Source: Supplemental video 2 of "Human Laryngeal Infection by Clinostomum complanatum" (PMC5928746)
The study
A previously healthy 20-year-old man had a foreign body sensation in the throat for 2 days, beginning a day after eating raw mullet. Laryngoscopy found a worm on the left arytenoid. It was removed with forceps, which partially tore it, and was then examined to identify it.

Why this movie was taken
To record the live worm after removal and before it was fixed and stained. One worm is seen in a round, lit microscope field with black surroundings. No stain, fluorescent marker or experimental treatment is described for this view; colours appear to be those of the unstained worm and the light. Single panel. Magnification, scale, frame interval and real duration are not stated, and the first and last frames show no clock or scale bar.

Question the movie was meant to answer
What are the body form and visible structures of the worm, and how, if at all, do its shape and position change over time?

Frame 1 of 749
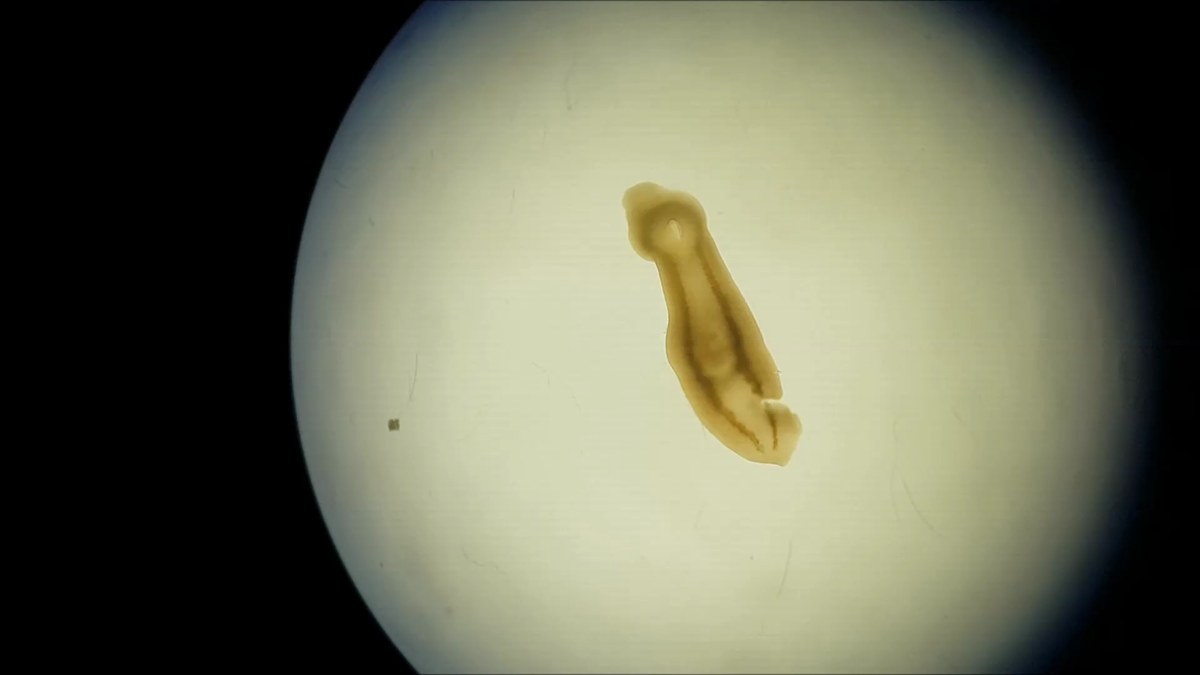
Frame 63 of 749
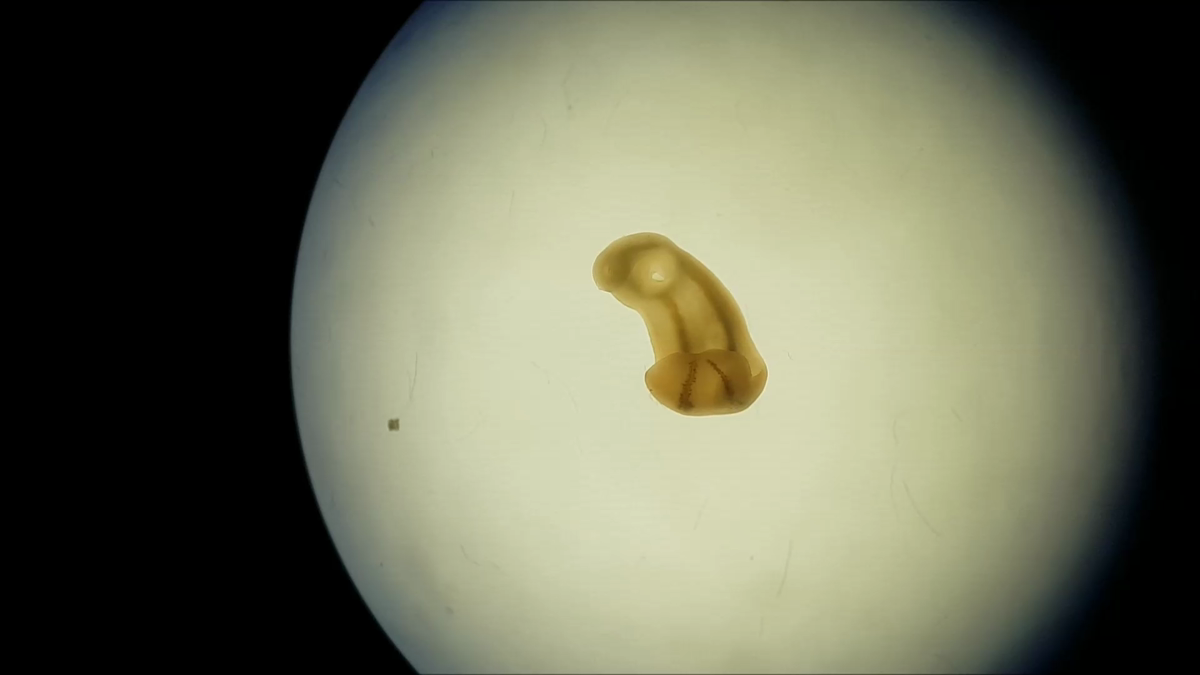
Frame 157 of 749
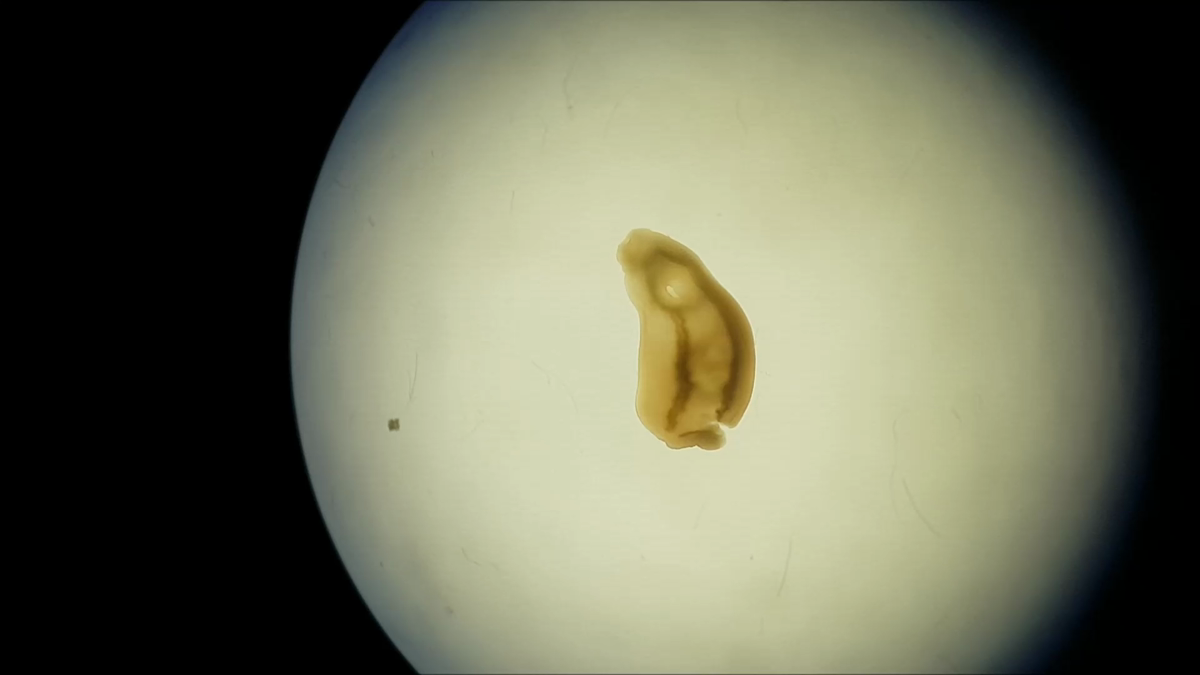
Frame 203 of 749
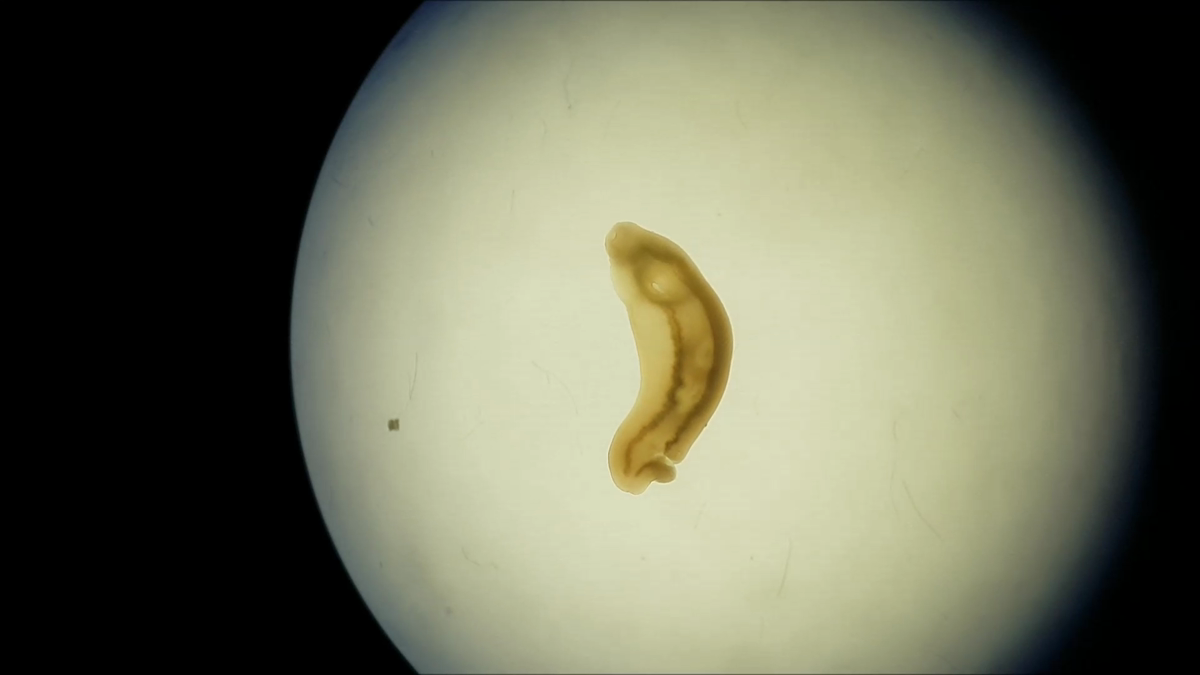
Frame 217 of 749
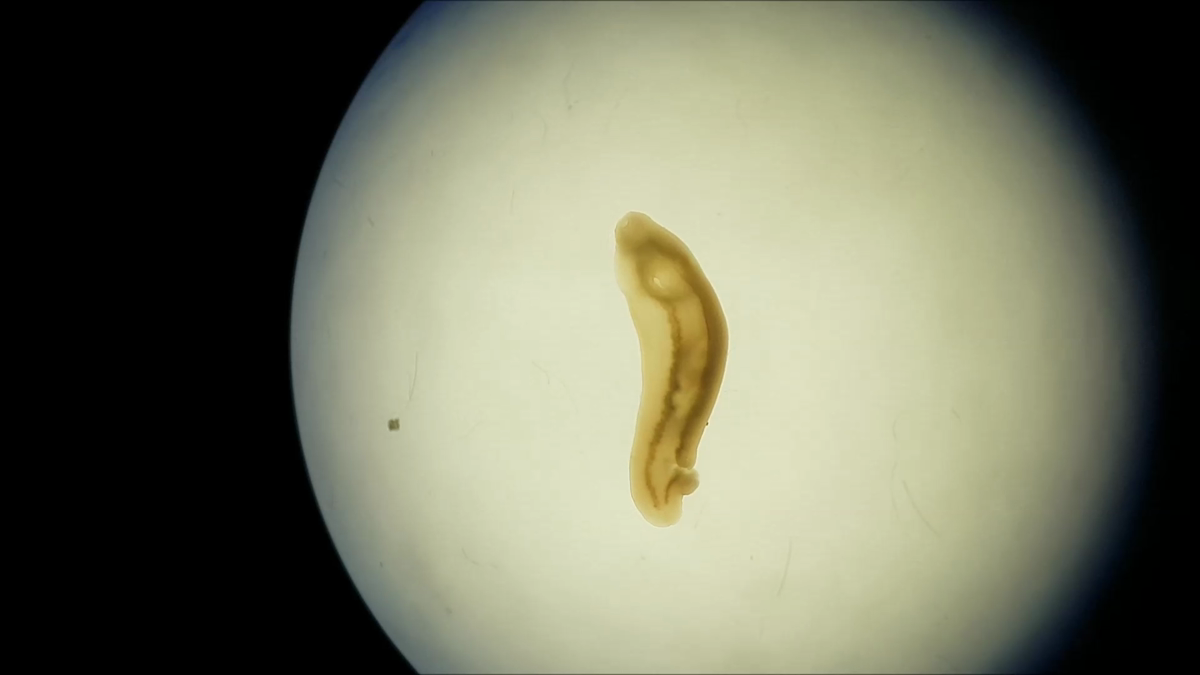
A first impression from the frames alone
The worm may be lying on its back, so folding, rolling and twisting could be righting attempts. The ventral sucker opening faces the viewer in nearly every flat posture (1, 157, 335, 428, 737). If the microscope views from above, the sucker points away from the dish and cannot grip it. That would explain why no firm anchoring or sustained crawling is seen. It also gives one reason for the repeated ventral tail folds, rolled margins and twist at 589-641, after which the worm returns to the same face by 663. Caeca in the tail flap look sharper than those in the trunk (43-65), consistent with a flap lying on the viewer's side. The instrument geometry is not stated, so this is a hypothesis.

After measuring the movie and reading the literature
Fluke shows its belly; righting remains untested
One throat fluke filmed after removal showed its belly face-on in 62 of 75 sampled frames and its back in none, but nobody recorded whether the camera was above or below, so the movie cannot show that the worm lay on its back or was trying to right itself.

The tests that would settle righting cannot be run here. The paper gives no microscope geometry, medium or orientation, there is no worm placed belly down, no intact worm, and the only other movie is laryngoscopy. What follows describes one torn worm in one movie.

Seen: the ventral sucker faces the viewer in 62 of 75 evenly spaced frames. It is partly covered by a rolled margin in 6, in profile in 6 and oblique in 1; the dorsal face appears in 0 of 75. The tear is on the image right in the open postures and in the stained mount, so the same face is shown, barring a mirrored image.

Also seen: two episodes of tail folding, a margin roll at 271-321, and one fast fore-body turn of about 90 degrees at 585-589 that ends in the original face by 661-663. The body never rolls over. The second fold continues in changing form through a long extension and contraction to the end.

Two supports for the reader's reasoning are weaker than stated. Flap caeca are clearly sharper than trunk caeca in 2 of 5 folded frames, and the tail is sharper even when unfolded. Loss of trunk caeca under the flap, a better sign that the flap is nearer the viewer, is clear in 5 of 10 hand-placed pairs, slight in 1, absent in 3 and reversed in 1. The crisp flap edge over the trunk at 43, 65 and 493 still favours a fold on the ventral, viewer's side.

Grip is also undecided. Over 112 frame pairs mid-body moves least (1.07 px per stored step against 1.50 at the sucker), but in 201-335 the sucker zone is the stillest, and the sucker hardly moves for stretches of 73-135 and 361-455. Temporary attachment to glass on the viewer's side is not excluded.

Inferred: ordinary ventral curling and stretching is the simplest account, about 70%. Work on other trematode stages describes ventral curvature and ventral concavities used in attachment, so such folds need no supine posture. Failed righting (15%) and a response to injury or handling (15%) remain. A worm lying on its back is about 65% likely, from ordinary viewing practice alone.

The paper prints the twisted posture as Fig. 1B and notes two ventral suckers, without discussing orientation or folding. I found no report of righting in flukes, in title and abstract searches only. What is left as new is a small description. Interest is low: the posture is real, and its cause is untested.

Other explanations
Failed righting in a supine worm, about 15%. For: strong folds and one fast twist; sucker would face away from the floor if viewed from above. Against: 0 whole-body rolls, return to the same face. Untested: gravity direction, prone control.
Injury or handling response, about 15%. For: the tail folds lie beside the tear. Against: the margin roll at 271-321 runs along the body well ahead of it. Untested: no intact worm.
Geometry rival, viewed from below with ventral side to the glass, about 35%; compatible with any of the three causes. For: a stable ventral view would be the natural rest; sucker nearly still for stretches. Against: mid-body is stiller overall and the sucker shifts freely at 481-529. Neither excludes it.
Video artefact or fluid jolt at 583-589, below 10%: background is fixed, only the worm changes; a fluid jolt was not tested.

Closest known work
Nearest opened: PMC4571110 (passages), trematode musculature. Same: ventral curvature, ventral concavity for attachment, mobile fore-body with leech-like movement. Differs: cercariae and metacercariae of other species, inferred mostly from muscle layout; no righting test. Left as new: only a description of such folds in one torn live C. complanatum.
PMC5928746 (source, opened): same worm and twisted posture; no orientation or folding.
PMC10238026 (passages): active motility of C. complanatum on laryngeal mucosa; no dish behaviour in passages read.
PMC4078730, PMC11732774 (passages): dextral genital organs, used for the chirality check.
PMC4345721: not available. Searches on righting returned no report in titles or openings; this does not prove absence.

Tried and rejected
Flap sharpness as a depth test: rejected, the unfolded tail is sharper too. Occlusion of trunk caeca: extended from 2 to 10 pairs, clear in 5, so the earlier firm wording was narrowed. Sucker as fixed pivot: minimum motion is mid-body overall but the sucker zone is stillest at 201-335; any bending body moves least near its middle, so the test decides nothing. Dense-flow first run gave no output. Sucker track after about 535 rejected by eye. Field-circle fit distorted by vignetting and not used. Fold rate against orientation: cannot be run, one orientation filmed.

